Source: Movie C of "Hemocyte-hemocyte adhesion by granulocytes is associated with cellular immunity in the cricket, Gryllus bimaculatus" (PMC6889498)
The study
The authors take blood cells (hemocytes) from adult crickets, Gryllus bimaculatus, keep them in culture, and film how they respond to E. coli, Sephadex beads or latex beads.

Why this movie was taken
It is the untreated comparison for the movies with E. coli or beads. Mixed, unsorted hemocytes are cultured alone in Schneider's insect medium with serum at 25 °C. The text says "after 12 h of incubation"; whether filming starts then or covers those 12 h is unclear. It is a single-panel, greyscale, label-free light microscope view inside a black border. There is no fluorescent marker, and nothing in the frames labels individual cell types. The dark patches are not identified by the paper. No clock or scale bar is visible in the frames seen, and the frame interval is not stated. The identification rests on the file caption and file order.

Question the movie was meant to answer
How do cultured hemocytes behave when no bacteria or beads are added, in their shape, movement and contacts with each other and with the slide?

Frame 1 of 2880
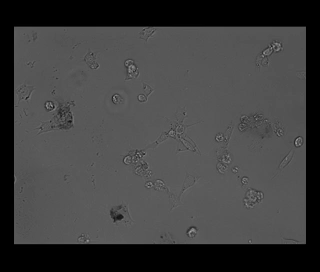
Hemocytes are a cricket's mobile immune cells, carried in the hemolymph of its open circulation. In insects generally, plasmatocytes and granulocytes adhere to foreign surfaces, engulf small particles and join into layered capsules around large ones, while phenoloxidase can seal targets in melanin. Spreading depends on integrin-type adhesion and actin pushing the membrane outward. This culture has no bacteria or beads, so it tests what the cells do by default, although the slide is itself a foreign surface and bleeding the animal may already have activated them.

The population is already mixed in state. Some hemocytes have attached and flattened into thin spindles or angular sheets with tapering processes, and a central group meets at its cell bodies with arms radiating outward, so adhesion and cell contact need no added target. Others remain round and refractile, singly or in small clumps, and are probably weakly attached; without markers, shape alone cannot separate cell type from activation state or poor health. Granular clumps could be aggregated or degenerating cells. The dark material, in one case within or on a spread cell, may be melanized debris, but this is a guess. Whether any of these cells crawl, or these contacts last, a single frame cannot show.

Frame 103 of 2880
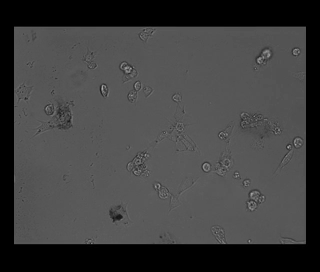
Even without bacteria or beads, the hemocytes keep switching between rounded and spread states and revising their contacts. Near the lower edge, a round cell moves sideways, flattens and ends as a long granular sheet, so roundness can be a passing state. In the upper right trio, the spread cell's margin withdraws while two refractile round cells remain, perhaps through loss of adhesion and actomyosin contraction, though death is possible.

Other round cells travel. One joins the pair beside a small flat cell, while a newly visible cell reaches the tip of a central arm. Their different directions against stationary debris favour crawling over drift. Several more appear away from the edges, probably settling from the medium.

The central group loosens as one body shifts outward along its arm. The lower right clump, which I suggested might be degenerating, resolves into distinct round cells, favouring aggregation. The dark-patch cells barely change.

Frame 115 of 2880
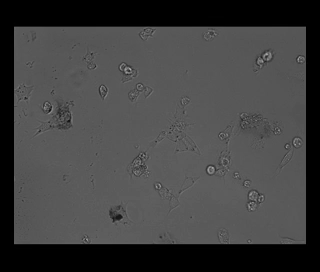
Spreading and crawling continue side by side without a target. The larger cell of the lower central pair flattens early in the interval, changing from a refractile ball to a thin granular sheet that reaches its triangular neighbour. The star-shaped central cell's raised body also thins, exposing its granules. Flattening that brings cells together fits new adhesion with actin-driven protrusion, although no molecule is visible here.

Other cells stay round while moving. One bright cell closes on the small flat cell beneath a spread neighbour until they touch, and the cell at the central arm's tip shifts sideways. A granular cell enters steadily past the upper edge, so migration as well as settling brings cells into view. Chance encounters could explain these contacts; attraction is not shown.

In the upper right cluster, a small process extends below the round cells, making the earlier withdrawal look more like remodelling than death. Dark-patch cells remain largely stationary.

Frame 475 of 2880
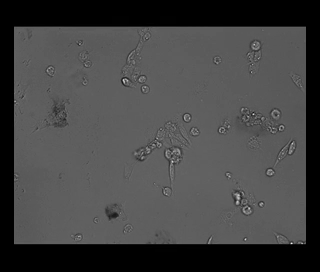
Adherent hemocytes are now gathering into larger aggregates, apparently through tension as well as crawling. In the lower centre, a spread cell lengthens its arm until it reaches the round cell near its neighbours. These cells bunch together, and the bunch moves to the central group while the arm's owner narrows to a spindle beneath it. Actomyosin shortening of an adherent tether would explain this, though the round cells may also crawl, so their travel need not all be self-propelled. The granular clump to the left first stretches into a chain reaching the central group. Late on, its body shifts toward that group, leaving a thin trailing cell, consistent with adhesion release followed by contraction.

The triangular cell rounds up, then regrows a fine process, so spreading is reversible. The upper left cluster links late with cells above it.

A round cell touches the large dark patch and later leaves, so this contact does not trigger lasting capture. The dark patches themselves stay anchored.

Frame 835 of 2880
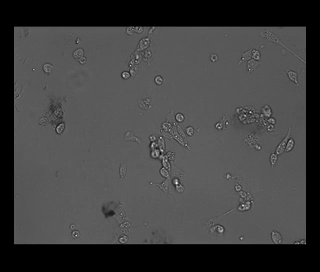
The aggregates now look like exchange points: hemocytes join, leave and change shape without a target. A compact refractile body, one cell or a few, stretches out of the lower right cluster early, detaches and crosses open substrate to the foot of the central column, where it stays beside it. Its elongating and rounding along the way suggest active crawling, probably actomyosin-driven, though attraction is unproven.

The granular clump completes its merger with the central group, while its thin trailing cell is left behind as an isolated spindle, supporting adhesion release before contraction. The rounded triangular cell flattens again as the spindle above it shortens, so adjacent cells can spread and contract at the same time. A long thread keeps the lower right cluster linked to a flat granular cell, a possible tether.

A refractile cell, probably from the upper cluster, reaches the large dark patch and remains along its edge, with other round cells beside or over it. This weakens my earlier impression that contacts there are only brief, but does not show encapsulation.

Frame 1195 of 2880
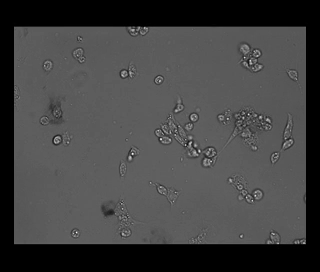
Aggregates are now being pulled apart and handed between anchors, which suggests that spread cells act as the tension-bearing links. A flat cell at the foot of the central column spreads outward, and the column then quickly collapses into a raised ball held between this cell and the triangular cell's group. The ball later shifts toward the flat cell and divides: a bright clump lodges at the tip of the spindle group, two round cells stay beside the flat cell, and a spindle and the triangular cell are left behind. Actomyosin contraction with failure of the weaker adhesions would explain this, though crawling may contribute.

The flat cell then stretches to the large granular aggregate, and its body moves there while its rear narrows to a thread.

Elsewhere, round cells join the upper right cluster, while the lower right cluster's long thread disappears. The refractile cell leaves the large dark patch and pairs with a flat granular cell, so my earlier suggestion of lasting contact there was wrong.

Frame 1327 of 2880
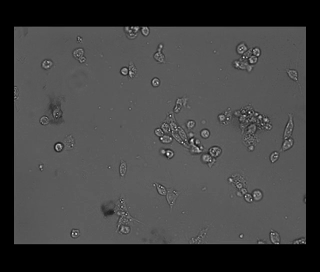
The tether between aggregates now gives way, and it parts beside the round pair without dragging cells along. The flat cell's thread stays stretched between the large granular aggregate and the two round cells until about frame 1296. Within five frames only a short stub is left at the aggregate, into which its owner draws. The round pair hardly moves, and a small flat foot that lay in line with the thread stays beneath the pair's lower cell. The thread therefore probably tore near this foot, or slipped off it, while the foot and the pair kept their hold on the slide.

Motile hemocytes meanwhile make brief contacts. The small cell above the spindle group rounds, elongates and touches the group's tip, seems to lie on it, then spreads and pulls back. Another cell wanders, changing shape, before settling round and refractile beneath that group. A third leaves the cluster at the upper edge as a stretched body and crawls off with a tail. Such shape cycles fit actomyosin-driven crawling, with contact not enough to hold a cell. The spindle group itself stays anchored, while the upper right cluster's lowest cell flattens and turns granular.

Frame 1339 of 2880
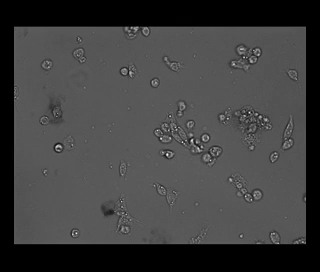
Two hemocytes near the centre show opposite halves of the crawling cycle at the same time, so each cell's shape seems set locally rather than by a signal shared across the culture. The cell that left the upper-edge cluster first flattens its front, then turns: a thin, ragged margin pushes out to one side, the granular body follows, and the beaded tail swings in behind. This front-to-rear sequence fits actin-driven protrusion with rear contraction, and supports self-propelled crawling rather than drift.

The cell above the spindle group does the reverse. Its frilled margin folds in early, and the body gathers into two rounded lobes, then a raised ball with a small knob facing the group. It probably contracted as its adhesions weakened, and it does not visibly reattach to the group.

The lowest cell of the upper right cluster extends a little away from its neighbours while staying attached. The spindle group, the large granular aggregate and the dark-patch cells hold their positions, so anchored and motile states coexist.

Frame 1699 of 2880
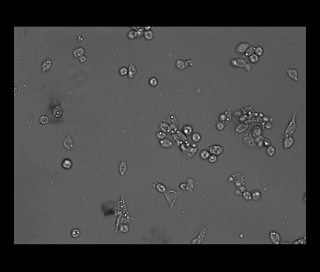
Hemocyte aggregates are behaving as open assemblies, probably because contractile pulling and crawling keep testing contacts of unequal strength. Along the large granular aggregate's underside, a cell first shows a frayed margin, then draws together into a discrete oval body, opening a gap between the granular arc and the flat cell below. This suggests that tight packing had hidden living, adherent cells.

Other cells rebuild links. A motile cell arriving from the right passes an oval neighbour and attaches to the aggregate's lower part. A round cell from beside the spindle group crosses to the small pair near the aggregate. The cell I had said did not visibly reattach does reach the spindle group, apparently flattening along it before rounding.

The wanderer beneath that group touches it briefly, then seems to contact a spindle and pass the triangular cell's pair. The refractile cell leaves its flat granular partner, so this pairing was also temporary. The former upper-edge cell keeps redirecting its protrusions with little net travel.

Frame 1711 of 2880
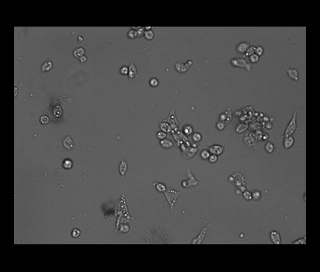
The hemocytes beneath the large granular aggregate are now pulling in toward it, while the flat granular cell next to them holds its place. The body between that cell and the granular arc moves up steadily and flattens against the arc's underside. Two smaller bodies follow, which exposes more of the flat cell's rounded outline. The round cell below also moves up, but lags enough for a gap to open. Blurred particles suspended in the medium drift the opposite way, so flow is unlikely to be responsible. Actomyosin contraction against the firmer aggregate, crawling, or both could explain the movement.

Beside the triangular cell's pair, a motile cell or pair changes direction: its ragged sheet gathers sideways, then a pointed process grows upward while the round part stays put. This fits rapid actin-driven protrusion before any travel. At top centre, a two-lobed body closes its waist into a granular crescent with a knob, but whether this is one cell or two is unclear. Most other clusters barely change, so remodelling remains local.

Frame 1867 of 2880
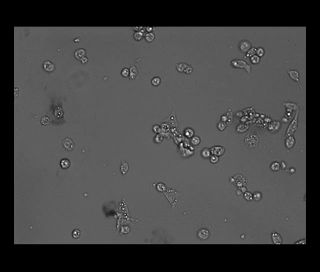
Hemocytes are crawling out of one aggregate and into contact with others, which makes me revise my last note: the bodies beneath the large granular aggregate are not simply being pulled into it. They shift sideways around the stationary flat cell and form a chain toward the neighbouring spindle. One cell with a bright inclusion then reaches that spindle, lengthens along it and spreads a broad sheet at its tip, while an oval body stays at the aggregate's near end. Spreading after arrival favours active crawling with new adhesion over passive towing. The round cell below moves away instead, and the flat cell is left as an isolated granular disc.

The motile cell near the triangular pair follows its upward process to the foot of the central group, skirts it, then joins its flank. The leading process did predict its travel, but its first contact was not enough to hold it.

At the lower edge, a spindle withdraws its process and rounds up quickly mid-interval, probably as adhesions release under cortical contraction.

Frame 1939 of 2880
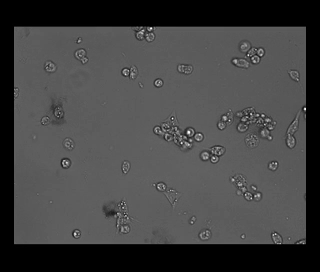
The spindle hand-off proves temporary, so the spreading I read as new adhesion did not secure a lasting attachment. The cell with the bright inclusion draws in its broad sheet early, lengthens along the spindle and slides off its tip, almost out of view. A small body beside it separates, crosses back and touches the oval cell at the large aggregate's end. That pair then swings beneath the aggregate, while the flat granular disc stays put. Weak adhesions releasing under actomyosin contraction would explain the departure, with crawling carrying the cells on.

Other small bodies also travel. Two leave a round cell on the right; one stops beside the lower right cluster, the other passes it toward the lower edge. They could be small hemocytes or motile cell fragments, though drift is not excluded.

The central group compacts: its flank cell shifts inward and its ragged lower sheet condenses late, probably by contraction. The upper right cluster's lowest cell withdraws its tail without leaving its neighbours.

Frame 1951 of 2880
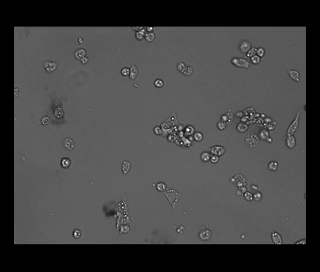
Contractile rounding and local spreading continue among the anchored hemocytes, while the smallest bodies now look carried rather than self-propelled. The rod beside the lower right cluster turns through several orientations almost in place, and the small lobed body beyond it tumbles toward the lower edge. A blurred speck far off on the left moves in a similar direction, so drift with Brownian tumbling explains these bodies better than the crawling I allowed in my last note; they are probably fragments or loose cells.

The central group keeps compacting. Its lower margin draws up and granules and bright inclusions crowd together, while the round cell at its left end stays outside the contraction, consistent with actomyosin tension among the attached members.

At top centre, the compact body bends and its waist reopens into two lobes, which favours two loosely joined cells, although one constricting cell is possible. A round cell in the upper left flattens into an angular shape without any neighbour touching it, so contact is not required for spreading.

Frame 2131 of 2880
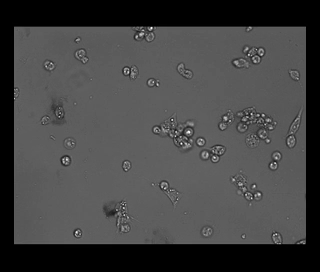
A motile hemocyte breaks out of the compacting central group, then returns, so compaction had not locked its members in. It first pushes a frilled sheet upward, draws its granular body after it and briefly clears the group. It then doubles back to the bright round cell and flattens into a sheet, which later shortens. That order fits actin-driven protrusion followed by rear contraction; whether the neighbours attracted it back is unproven. Late on, the group's lower margin pushes out a thin fringe around a granular mass, so spreading resumes beside contraction.

Roundness again proves reversible: the isolated upper left cell that had flattened rounds up. The broad, thin cell of the upper right cluster quickly gives way to a small refractile body, probably by contraction, though departure is possible.

A round cell enters past the right-hand spindle and stops against another round cell. Because a free rod drifts in much the same direction, flow could have carried it. Dark-patch cells stay anchored.

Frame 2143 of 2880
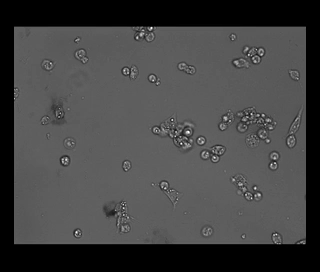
The culture is mostly holding still, and its clearest change is cells reshaping and pivoting at existing contacts. At top centre, the bent two-lobed body straightens as its upper lobe steadily shortens into a ball and the other bulges beside it. A shift in cortical tension would explain this, and the two distinct balls again favour loosely joined cells, though one constricting cell remains possible. Nearby, a round cell moves upward while the tiny lobed body beside it stays nearly in place, so the pair swings without separating, perhaps around a small point of adhesion. In the right-hand pair, the upper cell slides over its partner, so contact holds without fixing position.

The lobed body entering from the upper edge travels steadily toward the upper right cluster's side of the field centre while changing orientation. Free specks and the tumbling rod drift in broadly the same direction, so flow probably carries it. The central group, large aggregate and dark-patch cells stay anchored against that flow.

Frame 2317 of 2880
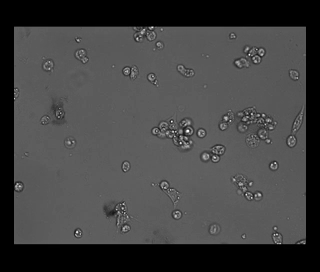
Two round hemocytes lose their hold and cross open substrate, which suggests that weakly attached cells can be carried without crawling. The upper cell of the right-hand pair separates, skirts the lower right cluster and slows as it nears the triangular cell's tip. Later, a round cell below the large dark patch, at first stationary, sets off in nearly the same direction. Neither visibly elongates or spreads, so flow acting after adhesion fails is more likely than actin-driven crawling, though rolling contact or hidden protrusions remain possible.

The central group, by contrast, reshapes in place. Its left sheet gathers into a rounded granular body, and another body rises late above the bright round cell, consistent with cortical contraction rather than dispersal. A neighbouring round cell repeatedly nears this group without being captured.

At top centre, the two balls merge into one bent, continuous outline, which weakens my preference for two joined cells and favours one constricting cell.

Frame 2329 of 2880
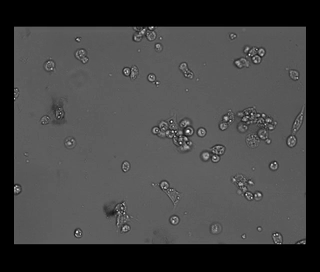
The triangular cell does not capture the round hemocyte that had slowed near its tip. The hemocyte moves on, first directly away and then slightly sideways, and the gap widens while the triangular cell keeps its shape. It stays round, and the round cell carried from below the dark patch also creeps on toward the edge. Free specks drift in a broadly similar direction, so flow remains the likeliest cause. A small body above the granular cell at the lower edge leaves steadily and travels much farther in the same time, so the larger cells may be slowed by weak, repeatedly breaking contacts with the slide, although active crawling is not excluded.

At top centre, the bent body straightens and its waist narrows again. My last preference for one constricting cell was therefore too strong: two flexibly joined cells remain equally possible. Nearby, the tiny lobed body pulls slightly clear of its round cell.

The central group and large aggregate scarcely change, so firm adhesion still resists the drift.

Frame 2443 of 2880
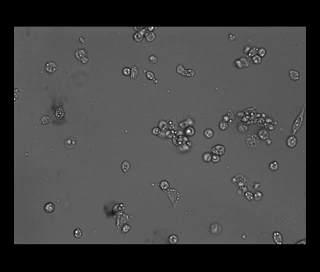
Loose hemocytes change direction nearly together, which supports carriage by a shared flow more than separate crawling. The round cell carried from below the dark patch slips half out of view at the field's edge, reverses near frame 2355 and travels back inward and down. The cell that left the triangular cell's tip stops its sideways drift at almost the same time, moves back the same way and heads to the lower edge. The few free specks that can be followed also swap their sideways direction, and neither cell visibly spreads, so a turn in the medium's drift would explain all of them. The round cell beside the central group fits less well: it rises until about frame 2395, then drops as its gap from the group widens, so intermittent adhesion, a hidden link or crawling may act there.

The bent body repeatedly bends and straightens in place, keeping one smoother and one granular end. Actomyosin tension could drive this, but one polarised cell or two joined cells still fit.

Anchored cells also remodel: the upper end of the lower dark-patch cell mass contracts from an angular to a compact, rounded form while its base holds. In the central group, the body above the bright round cell shifts out of focus, then resolves into two lobes without leaving.

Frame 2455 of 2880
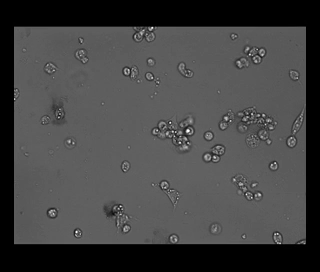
Firmly held hemocytes keep remodelling while loosely held ones slip past them. The isolated upper left cell pushes out a pointed process early and becomes angular, though no neighbour touches it. Its earlier flattening and rounding therefore look like repeated cycles of adhesion and contraction. In the central group, the two-lobed body above the bright round cell stretches upward into a blurred column while its base stays attached, probably by protrusion partly out of focus. The bent body pivots more upright without travelling.

The round cell near the left edge continues steadily downward without spreading, and its granule pattern changes, so rolling with weak adhesion is plausible. The one beside the central group drops quickly by about a third of its width and then stays put, a jump and hold that suggests a brief release from a weak contact rather than smooth carriage by flow.

At upper centre, an oval cell rounds up as a gap opens between it and the small lobed body below. Additional tiny bodies appear nearby; they could be shed fragments, but drifting debris is equally possible. The large aggregate and dark-patch cells remain anchored.

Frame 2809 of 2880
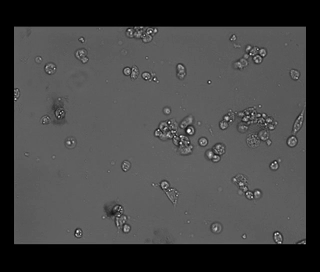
Contraction dominates among the anchored hemocytes, while one loose cell becomes held beside the central group and another breaks a contact. The bent body at top centre narrows at its waist into two balls, then one shrinks to a knob as the other enlarges, and by the end it is a compact granular oval. Such transfer of volume favours one cell driven by cortical actomyosin tension, although two overlapping cells could look similar.

In the central group, the pointed upper sheet withdraws and the left side gathers, while the lower margin later spreads a ragged granular fringe. Beneath the lower dark patch, a spread cell also loses its fine processes. The angular upper left cell rounds again, extending its spread-and-round cycle.

A round cell from upper centre travels in the same direction as the free specks until about frame 2600, then stops just above the central group. It stays there within a fraction of its width although specks keep drifting past, so something holds it, perhaps a process too thin to see or its own adhesion to the slide. The cell beside the group reaches the neighbouring trio, then retreats toward the group across the specks' drift, which favours crawling or recoil of a hidden link over passive carriage.

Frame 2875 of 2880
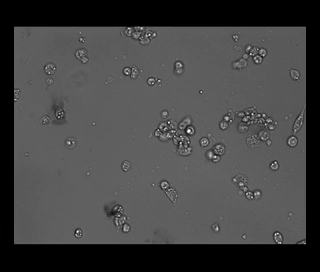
Local contraction continues to the end of the movie while the large aggregates hold. The round, thin cell at the lower edge quickly shrinks early on to a small compact body, probably as its margin detaches under cortical tension. The triangular cell draws in one corner and narrows, still touching its round partner. The bent body pivots, then develops a waist between two lobes again, so my preference for one cell over two was premature.

Loosely held cells keep touring. A small round cell skirts the isolated granular cell at upper left, moving fastest mid-interval, and stops beneath it without clear attachment. At upper centre, a round cell and its tiny lobed companion shift together while the companion swings around it, which suggests a flexible link. The cell above the central group still hovers unjoined.

Thus, without added bacteria or beads, these hemocytes stay active: spreading reverses and many contacts are temporary, while anchored aggregates persist and slowly exchange members.

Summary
Cricket hemocytes cultured without added targets cycled between adhesion, spreading, contraction and release. Probably, actin protrusion flattened them and actomyosin tension rounded or pulled them, but no molecule was visible. The frame interval is unknown, so times are frame numbers. At frame 1, many cells were spindles or angular sheets, and a central group radiated long arms. By 475–835, tethering and crawling had gathered cells into larger aggregates. By 1195, a column had collapsed and divided between anchored cells, and a stretched cell bridged to the large granular aggregate. That bridge parted between 1296 and 1301, beside the round pair at its far end. Through 1699–1951, motile cells left aggregates, joined others and departed again, while the central group compacted. From about 2131, loose round cells slid past anchored ones. Two of them reversed their sideways course together near 2355, and the few trackable specks changed course too, so flow probably carried them. Around 2600 another loose cell stopped just above the central group and stayed. By 2875, most cells were rounded or compact, including the central group. A few spindles persisted, and the large aggregate and dark-patch cells held position.

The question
Without bacteria or beads, these hemocytes are not quiescent. They attach to the slide, spread, crawl, round up and often respread (frames 103, 1339, 2131, 2455). They aggregate without an added target (475, 835), but many contacts are temporary (1327, 1939, 2329), while some clusters persist to 2875. The movie answers clearly for shape and for cell contacts, and partly for movement. Elongated cells that turn front first crawl, whereas the late travel of round cells, alongside drifting particles, is probably mostly flow. Cell types cannot be told apart, and rates are unknown without a time or length scale. The slide and bleeding may already activate cells, so this is a baseline under culture, not an inactive state. One field cannot show how typical it is.

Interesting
First, spreading declined, mostly in the first half. The area of faint, flat cell material fell from about 8% of the field to under 3% by frame 961, and bright refractile material rose from about 6% to 15% by 1441, then changed little. This could mean fading activation, weakening adhesion or stress from culture or light. A focus shift may exaggerate it, but many cells are seen rounding directly. I am fairly sure of the trend, not its cause. Counting spread cells across fields, with a viability dye and reduced illumination, would test it.

Second, much fine debris on the slide fades. In the left third of the field it stays at about 30–40 specks to frame 400, then falls gradually to about 5 by 1141. Some marks blur and fade in place with no cell on them, which fits a focus change better than uptake. A few specks are not seen again after a small cell settles over them near frame 301, so they may be engulfed or merely hidden. Labelled particles, with and without cytochalasin D, would separate uptake from loss.

Third, the top-centre body repeatedly bends, narrows and reopens between two lobes (1867–2875) without separating visibly. It could be joined cells, one contractile cell or a stalled division. I am sure of the cycling, unsure of its identity. Nuclear and membrane dyes would count cells; a myosin inhibitor would test tension.

